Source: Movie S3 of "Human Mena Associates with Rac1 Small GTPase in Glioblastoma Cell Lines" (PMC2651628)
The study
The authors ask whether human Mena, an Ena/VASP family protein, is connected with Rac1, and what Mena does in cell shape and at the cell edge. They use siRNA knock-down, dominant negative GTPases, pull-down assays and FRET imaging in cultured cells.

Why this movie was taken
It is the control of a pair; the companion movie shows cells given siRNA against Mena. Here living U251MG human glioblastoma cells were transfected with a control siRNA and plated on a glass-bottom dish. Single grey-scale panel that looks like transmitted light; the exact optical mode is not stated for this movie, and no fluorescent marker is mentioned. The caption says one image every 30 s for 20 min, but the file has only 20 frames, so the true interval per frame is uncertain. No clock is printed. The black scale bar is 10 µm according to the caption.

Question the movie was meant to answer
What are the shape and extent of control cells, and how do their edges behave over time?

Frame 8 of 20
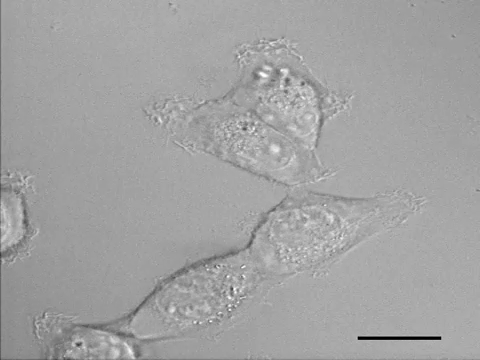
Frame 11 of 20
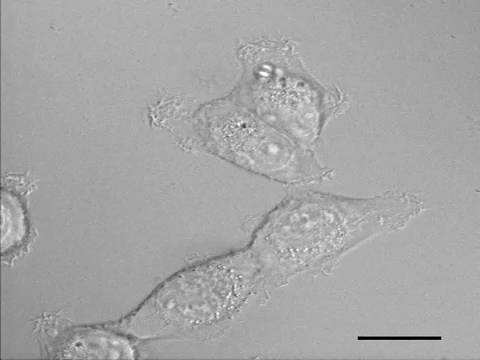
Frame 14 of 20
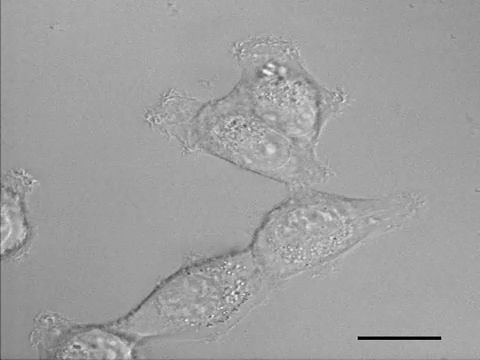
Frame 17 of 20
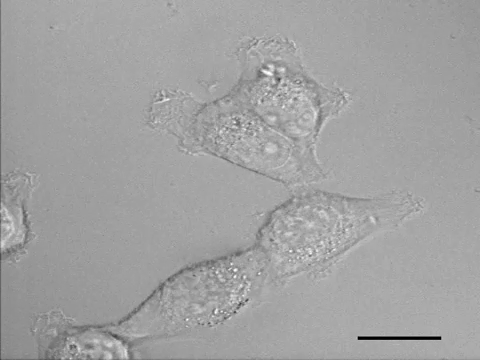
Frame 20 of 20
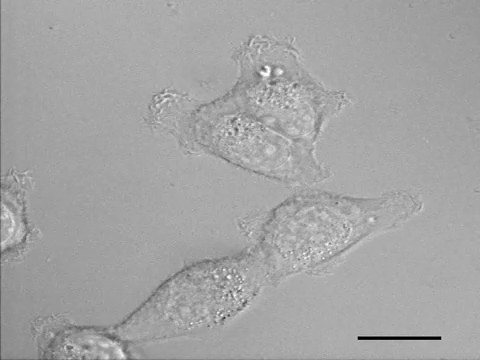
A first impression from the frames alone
The middle cell is lengthened from both ends as its flank stops protruding. Seen: the far cell's rear border and the end cell's body both draw away from the middle cell, the junctions hold, and the middle cell's lower fringe is lost by about frame 17 apart from brief wisps in frame 18. Established: raised membrane tension can suppress actin-driven protrusion in other cells. Inference: pulling by neighbours may stop the flank of a connected tumour cell from protruding. The order (drift first, fringe loss later) fits but does not prove it, and this is one cell.

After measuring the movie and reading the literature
Middle cell lengthens while its lower fringe fades
In the one chain of joined brain-tumour cells filmed, the middle cell gets about 16% longer while the thin moving fringe on its lower side fades; other edges fade too, so the movie does not show that being pulled stops the fringe.

The decisive tests, cutting a junction, measuring tension and repeating the event, cannot be run here. The available statistical test found no link between flank activity and stretch rate, though one cell and 19 frame pairs make it weak.

What is seen, in 1 of 1 chained middle cell: three joined control cells lie at the lower left. Tracking both junctions against fixed specks and the scale bar gives 153 px at the start and 179 px at the end, a 16% lengthening, slow to frame 14 (5.6%) and fast from frame 15-16. Both junctions hold. The lower fringe's outer limit falls from about 54.7 to 48.4 px from the chain axis. Its last full-length wave is in frames 14-15 and a wisp remains in frame 18; only frames 19-20 show a still, smooth edge. The first reader's description is right, but the full stop rests on two final frames.

What is untested is the cause. The timing overlaps, and flank activity falls as junction distance rises (rho -0.83). But the end cell's ruffle gives -0.94, the far tip -0.83 and a separate cell at the left -0.72: anything that declines steadily would correlate. All 6 of 6 lasting ruffles decline, two only slightly (to 0.88-0.89) and four to 0.60-0.74; the middle flank is at 0.61. The strongest of these are on chain neighbours, so only the left cell is a clean comparison. The far cell's rear ruffle, by the same junction, vanishes and returns within the last eight frames, and 1 unattached cell in Movie S4 loses and rebuilds a lamella. That partly meets the first reader's refuting condition; only partly, because S4 is Mena knock-down and its cell is more spread. Against my reading, the flank ends quieter (0.23 of early) than any lasting ruffle and does not recover before the file ends. A focus or light effect could add to the fade.

The source paper uses the movie for cell shape and lamellipodia only; Figures 3, 4, 5, 7 and S5 do not show this event. Tension limiting actin assembly is known in neutrophils (PMC4900667); self-limiting protrusion cycles are known in HT1080 cells (PMC8942371). A possibly closer paper could not be read.

Verdict: real lengthening with a concurrent fade, most likely an ordinary retraction phase (60%); tension-driven suppression about 18%. Many chained and single control cells, scored for flank activity against length, would decide it.

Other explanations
1. Stretch raises membrane tension and suppresses the flank (first reader). For: fast lengthening (from frame 15-16) overlaps the final loss; last-pair flank activity is lower than at other edges; the mechanism is demonstrated in neutrophils (PMC4900667). Against: a full-length wave at frame 14 with 5.6% lengthening; activity still 1.6-1.8 in pairs 17-18 at 11-15% lengthening; no link to stretch rate after detrending; decline shared by 6 of 6 lasting ruffles. Needed tests (junction cutting, tension probe, repeats) cannot be run. About 18%.
2. Shared or reversed cause: flank detaches or contractility changes, which lets the ends be drawn out. For: overlap in time. Against: no adhesion or force readout. About 12%.
3. Imaging: focus, or light effects on all cells. For: brightness falls at frame 8, texture of one upper nucleus falls from about 8.5 to 6.7, a bright halo replaces the fringe, and the decline is shared by all lasting ruffles. Against: granules, dark edges and fine ruffles stay sharp in frames 17-20. About 10% as the main cause; it may add to the fade.
4. Stage drift or display scaling: excluded for the lengthening.

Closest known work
PMC4900667 (opened), nearest opened: in neutrophils raised membrane tension, including after 40% radial stretch, acts through mTORC2 to limit actin assembly. Same idea; differs in cell type, applied stretch and measured tension. What would be new is only the setting: a tumour cell lengthened by its neighbours, seen once, cause untested.
PMC8942371 (opened): local protrusion-retraction cycles limited by Rac1-GTP dips in HT1080 cells; fits a fringe ending without outside pulling.
PMC4552721 (opened): neural crest cells pull apart by protrusions facing away from the contact; there the junction breaks, and no middle-cell flank is studied.
PMC3237434 (opened): fibroblasts on square islands put lamellipodia at corners rather than sides; adhesion position rather than membrane tension.
PMC2913244 (not opened, abstract): N-cadherin contact inhibits protrusion and Rac1 at the contact and promotes them at the free edge.
Katsumi 2002, PMC2173027, 'Effects of cell tension on the small GTPase Rac': not in the open collection, title seen in a reference list only; possibly closer, not tested.

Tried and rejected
Stage drift as cause of lengthening (rejected). A wide flank band (includes granules and junction) and outer-minus-body area from rays (body threshold jumps): not used. Activity as a ratio to background noise: replaced, because noise rose from about 0.69 to 0.94 in the last pairs and exaggerated the late decline; for the upper lamellae 0.73-0.74 became 0.88-0.89 after subtraction (windows three versus four pairs). The order 'drift first, fringe loss later' as proof of cause: early drift was 2.5% or less, and the fast phase overlaps the loss.

